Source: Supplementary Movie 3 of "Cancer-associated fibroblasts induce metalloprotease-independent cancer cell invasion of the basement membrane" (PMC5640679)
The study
The authors ask whether fibroblasts taken from human colon tumours (cancer-associated fibroblasts, CAFs) affect how colon cancer cells interact with a basement membrane. The membrane is decellularised mouse mesentery held on an insert, with cancer cells plated on one side and CAFs embedded in type I collagen on the other.

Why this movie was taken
It is the 3D overview of long-term live imaging of this co-culture, with no drug added. HCT116 human colon cancer cells express cytoplasmic GFP (green); CAFs from patient 1 carry a vital membrane dye, DiI (red); the mesentery is seen by reflected light (cyan/blue). Single panel: a tilted 3D rendering in a white box with unlabelled tick marks, green cells plated above the mesentery and red cells below. Two-photon microscopy, stacks with 1 µm steps, one every 15 min. Imaging began after 5 days of co-culture; the printed clock runs from 0 to 45 h. No scale bar value is given.

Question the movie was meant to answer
How are the cancer cells, the CAFs and the mesentery positioned relative to each other, and does this change over time?

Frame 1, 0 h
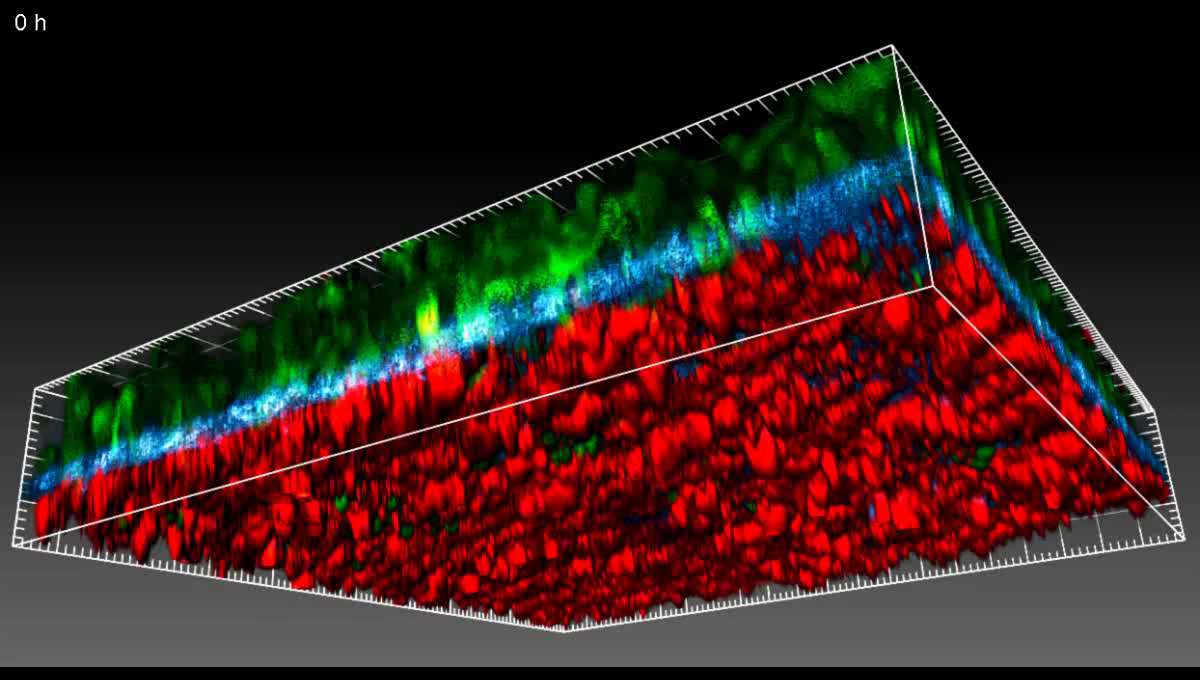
In a colon, epithelial cells rest on a basement membrane, a dense sheet of laminin and collagen IV whose pores are too small for a cell body, with fibroblasts in the collagen-rich stroma beneath. In carcinoma this sheet separates tumour cells from CAFs until it is breached. In other systems, cells cross by cutting it with proteases, by pushing or pulling it open, or through existing gaps. This co-culture rebuilds that boundary with decellularised mesentery, so no resident cells remain to repair it, and tests whether CAFs change how HCT116 cells deal with it.

After five days together, the compartments are still largely separate. GFP-expressing HCT116 cells have piled into a multilayer on their side, the mesentery's reflection runs as a nearly continuous band, and DiI-labelled CAFs are densely packed directly against its underside, close enough to remodel it by contact. Reflection probably reports the sheet's fibres more than its laminin, so a bright band does not prove an intact basement membrane.

The separation is not perfect. At one narrow break in the reflection GFP already spans the sheet, and about nine small GFP patches, under 1% of the stromal face, appear between CAFs. These may be early invaders, but some could be cancer cells seen through gaps. One spot above the mesentery, directly over a large CAF, carries both GFP and DiI: perhaps a CAF process reaching through, transferred dye, or axial blur.

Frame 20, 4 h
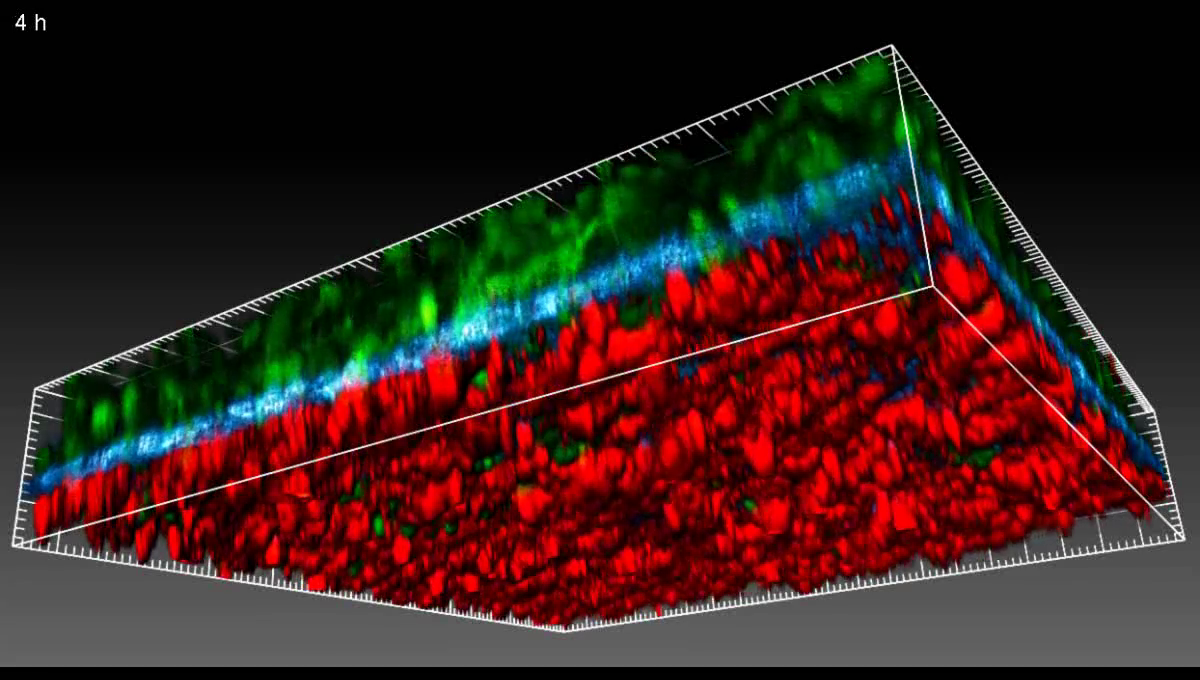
HCT116 cells are already lodged on the stromal side, and one is rounding up there while most of the mesentery still looks like a continuous sheet, so any crossing is local rather than a collapse of the barrier. The clearest case lies just beneath the mesentery: a thin GFP wedge squeezed between CAFs at 0 h becomes a compact body by about 1-2 h and brightens by 3-4 h. Its persistence favours a cancer cell or protrusion resident in the CAF layer, though part of the change may be a CAF edge moving off it. Deeper patches appear or brighten too, but GFP on the stromal face hardly rises overall, staying near 0.7-0.8% of that view.

At the narrow break in the reflection, GFP persists but weakens a little, and the break does not widen. CAFs are probably pulling on the collagen and the overlying sheet as they move, which in other systems can widen gaps; no new hole is seen here.

The double-labelled spot above the mesentery loses about 40% of its DiI in 2 h and about half by 4 h, while its GFP stays constant. That argues against stable dye transfer and fits a CAF process moving away, or less spill from the large CAF beneath.

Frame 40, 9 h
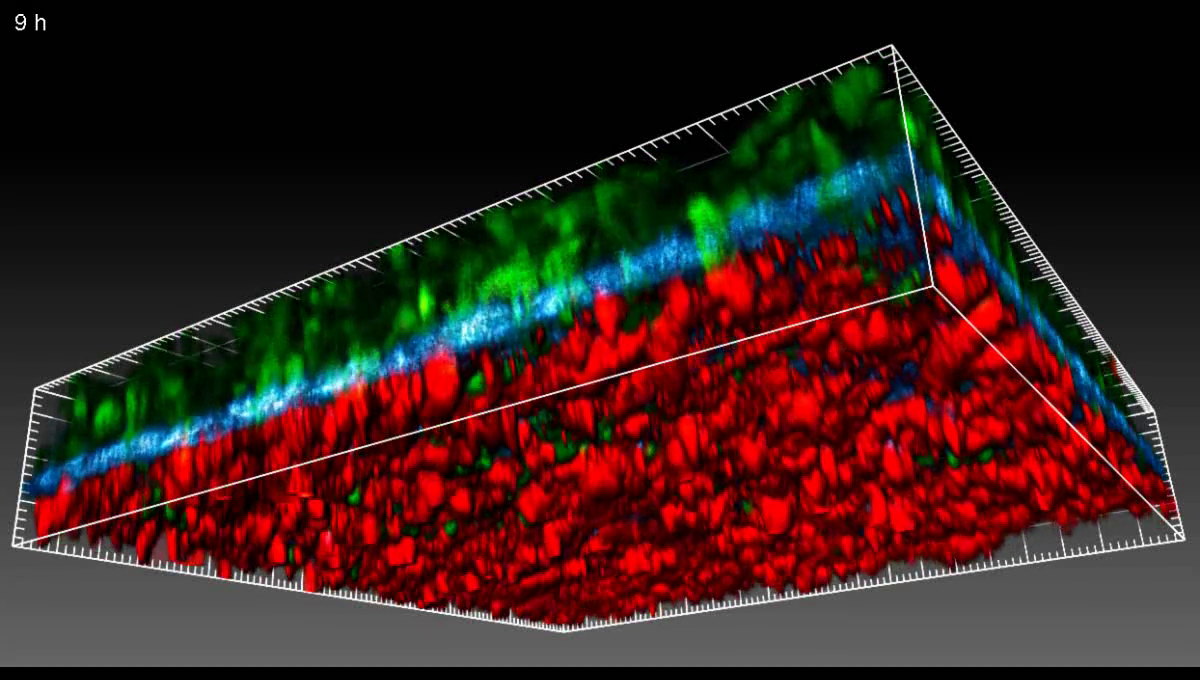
An HCT116 cell, or a small group, is filling the weak spot in the mesentery more strongly. The reflection was already interrupted there at the start, with some GFP in it; that GFP was faint around 4 h. It becomes broader and taller by about 6 h, and by 9 h forms a bright column spanning the band down to a large CAF beneath, with some GFP and DiI overlap where they meet.

The break does not widen as the column grows, so the cells are probably exploiting an opening made earlier, perhaps by CAF pulling or proteolysis during the first five days, or present in the mesentery from the start. Because this is the cut edge of the imaged volume, a cell sliding sideways into it could look similar, and axial blur could exaggerate the contact.

Elsewhere the mesentery holds. Most GFP patches among the CAFs stay put, including the one just beneath the sheet, and a small new one persists from about 6 to 7 h, so GFP on the stromal face rises only slightly, to about 1% of that view. Such stability favours resident cancer cells or protrusions over chance uncovering, but no cell is seen completing a crossing.

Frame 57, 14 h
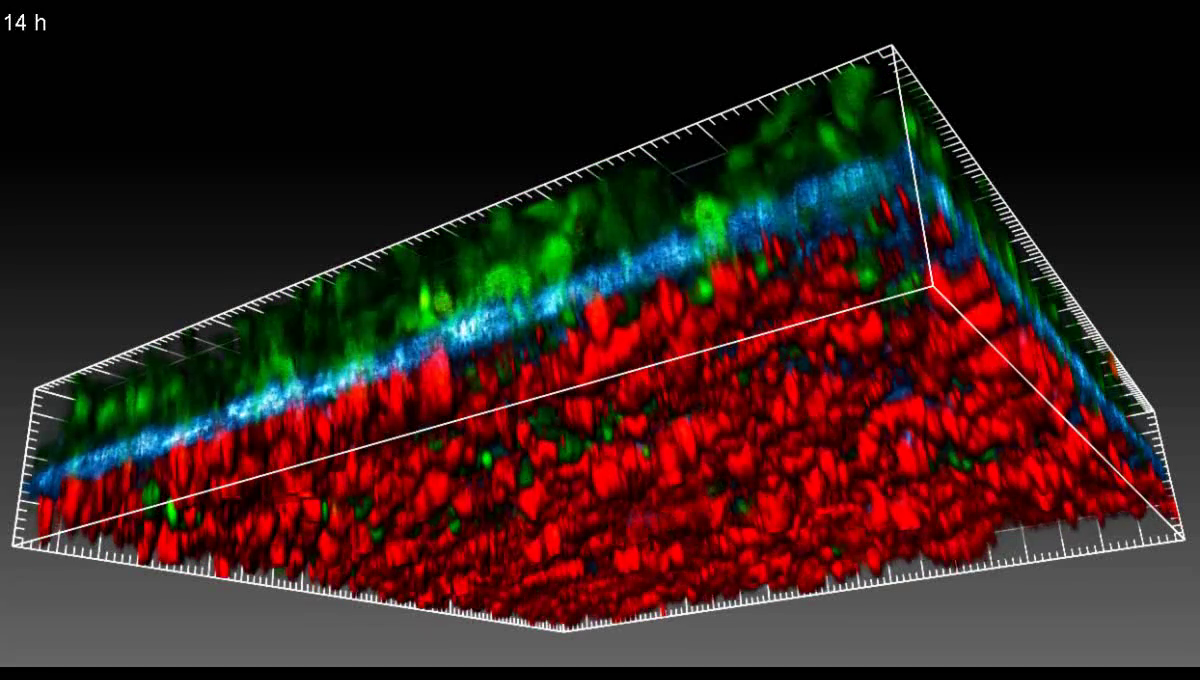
HCT116 cells now appear in the stroma directly below the mesentery gap, the strongest sign of invasion so far. The GFP column keeps bridging the gap while the large CAF beneath it stays in place until about 12 h. That CAF then shrinks or shifts, and by 13 h GFP appears at its flank, becoming a compact, cell-like body by 14 h. A smaller one appears nearby, just under the sheet. The order suggests that the CAF yields space and cancer cells or protrusions enter it, perhaps along a path it opened through the collagen. CAF withdrawal could also have simply exposed cells already there, and a continuous passage through the gap is not resolved.

Other GFP patches appear or grow among the CAFs: one near the back corner brightens and rounds up from about 10 h, and others emerge at the far end of the CAF layer by 12 h and persist. The mesentery band shows no clear widening of its gap, so entry remains local.

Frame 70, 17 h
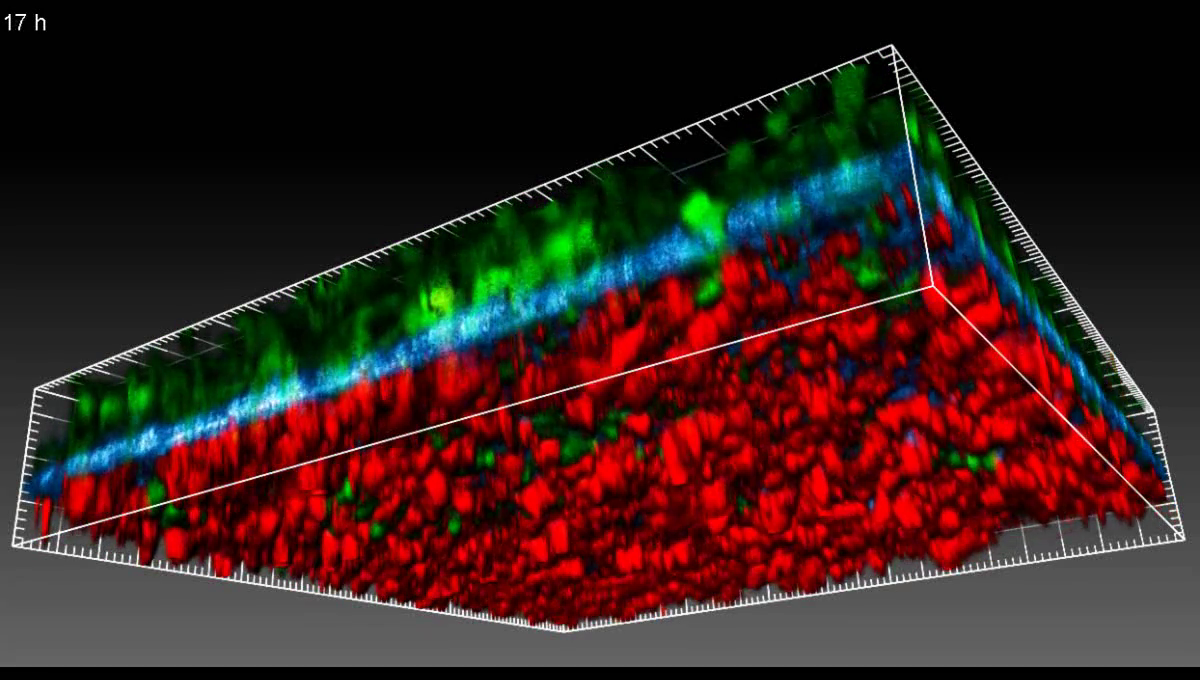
At the gap, the HCT116 cells now look pinched. The GFP column gathers into a bright, rounded body above the mesentery and tapers to a narrow neck along the edge of the reflective sheet, while the body beneath it persists, elongates from about 15 h and tilts toward the gap. An hourglass like this would fit a cell, or two in contact, squeezing through a tight opening that limits passage of the nucleus. Yet most of the GFP stays on the upper side, so a column pulling back is equally possible, and continuity across the sheet is still unresolved.

Nearby CAFs are restructuring: one stretches obliquely under the sheet, and a tall one farther along loses its compact outline. Above that second CAF, a rounder GFP body flecked with DiI, small at 14 h, enlarges beside the older double-labelled spot as that one narrows; it could be an HCT116 cell that has taken up CAF membrane, or one sliding into the cut edge. From about 16 h the whole sheet shifts slightly, so some changes at this edge may be a slightly different slice.

Deeper GFP patches turn over, gains only slightly exceeding losses, so there is no general advance.

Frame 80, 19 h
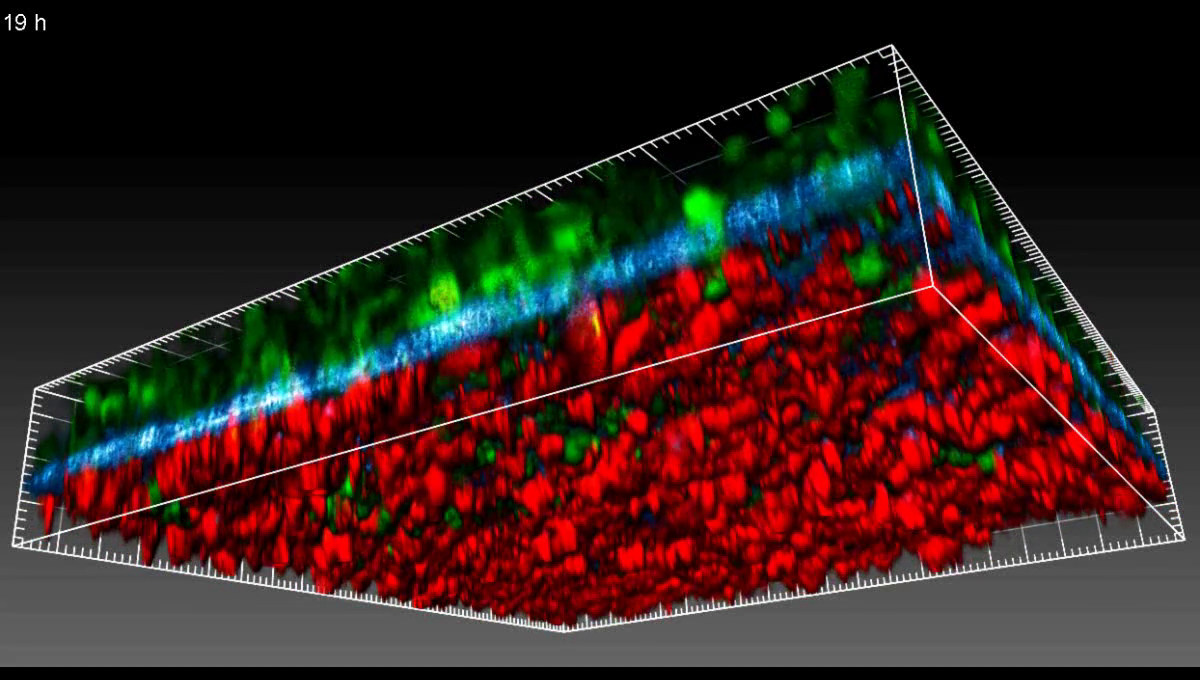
A CAF moves up against the underside of the mesentery, away from the known gap, and appears to draw the sheet toward it. Its site is mostly dark at about 17-18 h; DiI then fills in from about 18 h, and by 19 h a tall CAF spans from the stroma to the sheet. As it arrives, the lower part of the reflective band above its tip dims by about a quarter, while reflective material roughly triples just below, inside the tip. This fits a contractile cell pulling matrix down and thinning the sheet locally, though the cell could also bend the light. The whole sample shifts slightly in this interval, but that would not carry reflection into one CAF's tip. A sharp GFP-DiI streak brightens there, perhaps contact with a cancer-cell protrusion or GFP-containing debris.

Above the sheet, the DiI-flecked GFP body has become cell-sized, and the older double-labelled spot beside it is lost or merged. Its rounded form favours an HCT116 cell carrying DiI, or a dying cell, over a thin CAF process.

At the gap, HCT116 bodies persist above and below with little net movement, which favours a stall over rapid crossing. A faint GFP patch emerges below a neighbouring CAF by 19 h, but that CAF's lower edge also retreats, so it may only be uncovered.

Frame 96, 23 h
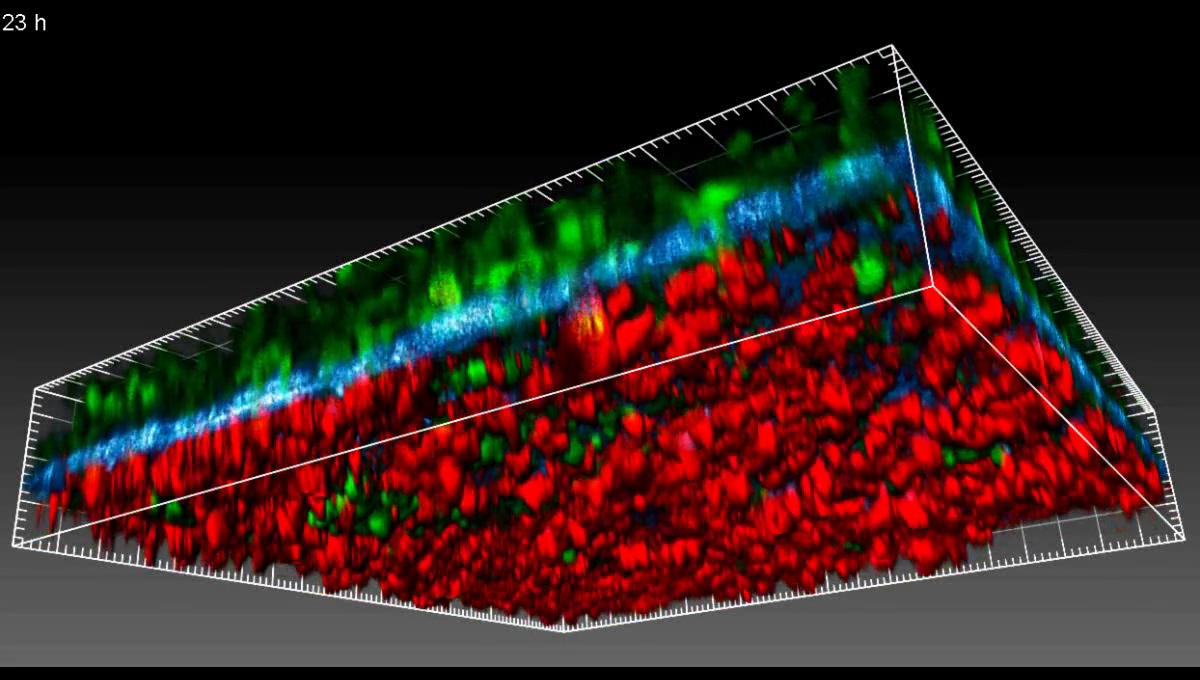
HCT116 cells are building up on the stromal side, away from the known gap. Directly under the mesentery, the faint GFP patch seen at 19 h brightens and broadens into a cluster of bodies by about 22 h, while the CAF above it loses most of its DiI signal from 20 h. Uncovering alone would not readily explain this growth, so cancer cells are probably moving into space the CAF gave up, as near the gap earlier. Deeper among the CAFs, scattered patches become a larger, brighter group, and GFP on the stromal face grows from about 2.0% to 2.6% of that view. Four hours is short for division to account for this, so movement or clustering, plus some uncovering, is likelier.

At the gap, the large HCT116 body above flattens and dims, while the one below gives way to DiI with only a GFP-DiI streak left. That weakens the idea of a cell squeezing through there, though CAFs may now hide it.

The tall CAF stays against the sheet as its double-labelled streak multiplies, from lasting contact or engulfed debris. The lower part of the reflection above its tip stays about a third dimmer than before contact, with reflective material still drawn into the tip: a sustained local dent, not a resolved hole.

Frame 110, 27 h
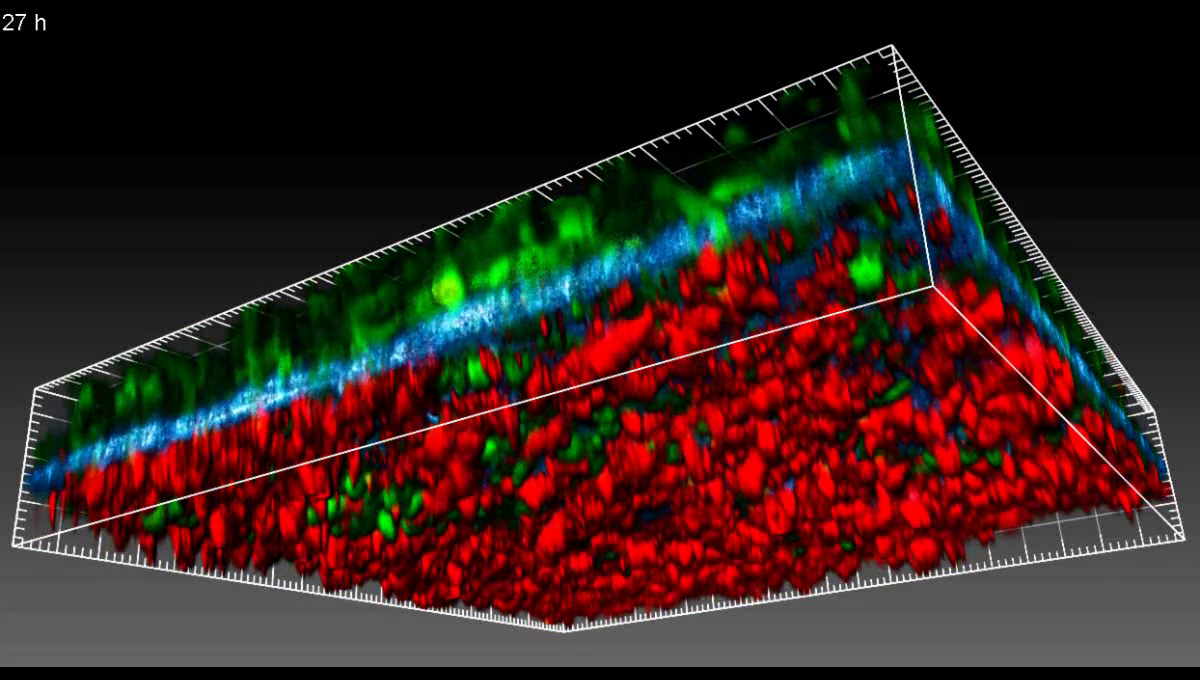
The tall CAF lets go of the mesentery and the sheet recovers. Its DiI and the GFP-DiI streak fade together from about 25 h and are gone by about 26 h, ending roughly seven to eight hours of contact, while a large CAF stretches obliquely deeper in the stroma, probably the same cell pulling back or a neighbour replacing it. As it leaves, the dimmed reflection above its tip returns to its earlier level and the reflective material below fades, as expected if an elastic sheet springs back after being pulled. No permanent breach is left there, though removal of an optical shadow could look similar.

HCT116 cells are meanwhile spreading in the stroma faster than before: GFP on the stromal face rises by about half, from 2.6% to 3.9% of that view. Established clusters persist and enlarge, and small patches appear below the bright corner body from about 25 h and deeper from about 26 h. Movement and uncovering probably both contribute.

At the known gap, the rounded GFP body above dims and draws out into a strand crossing the reflective band, and the CAF below narrows to a point meeting it. This partly revives the squeezing idea, though passage remains unproven. The DiI-flecked body above the sheet stays rounded as its GFP brightens, making a dying, leaking cell less likely.

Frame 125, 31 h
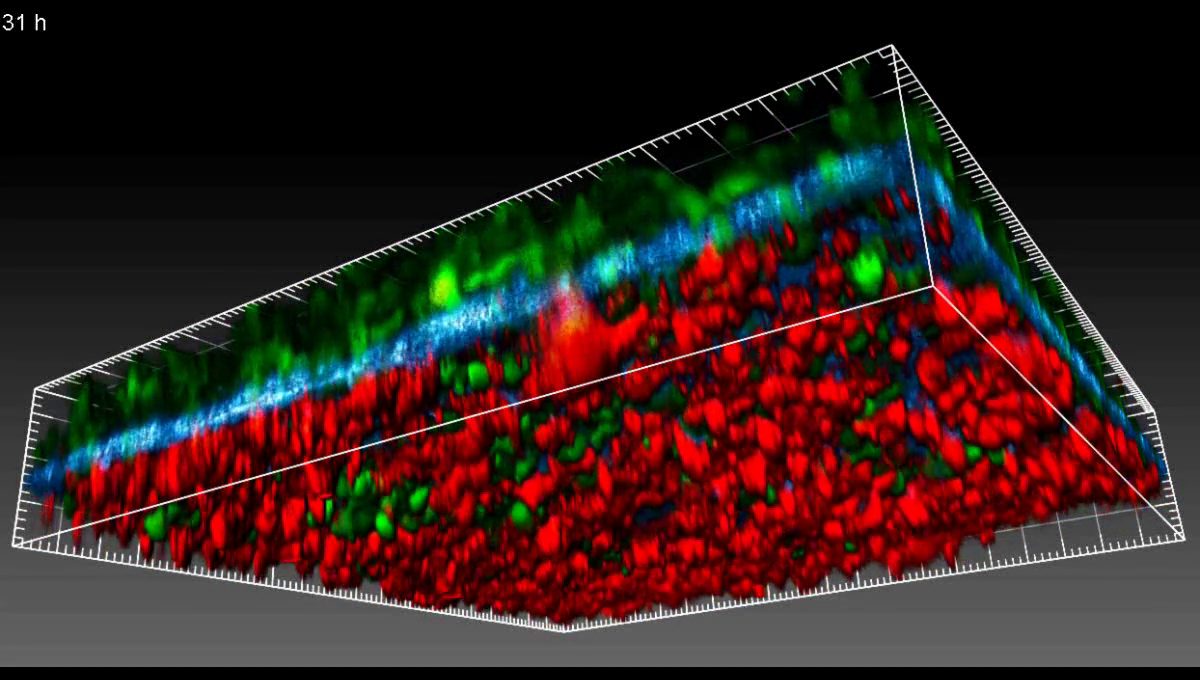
A CAF is reaching up to the mesentery again, in the region the tall CAF left by about 26 h, and the sheet deforms again. From about 28-29 h a thin DiI spike rises beside the oblique CAF; it overlaps the reflective band before 30 h, then broadens into a wedge by 31 h. Above it the upper part of the reflection drops by about 40%, and reflective material more than doubles just below, around the tip. Repeated contact with repeated local thinning fits a CAF pulling on matrix in cycles, but whether this is the same cell is unclear, and optical distortion by the cell remains possible.

Its tip carries DiI, GFP and reflection together, as might a CAF process entering the sheet or touching an HCT116 protrusion; axial blur could look similar. Just beside it, GFP within the mesentery strengthens while HCT116 cells above dim, perhaps cells moving into the sheet.

Cancer cells keep spreading beneath: GFP on the stromal face climbs from about 3.9% to 5.2% of that view, with clusters enlarging and a rounded GFP body emerging under a CAF from about 29 h. Some of this is uncovering, as CAF coverage falls slightly. At the known gap, GFP weakens and the CAF below shrinks, so passage remains unproven.

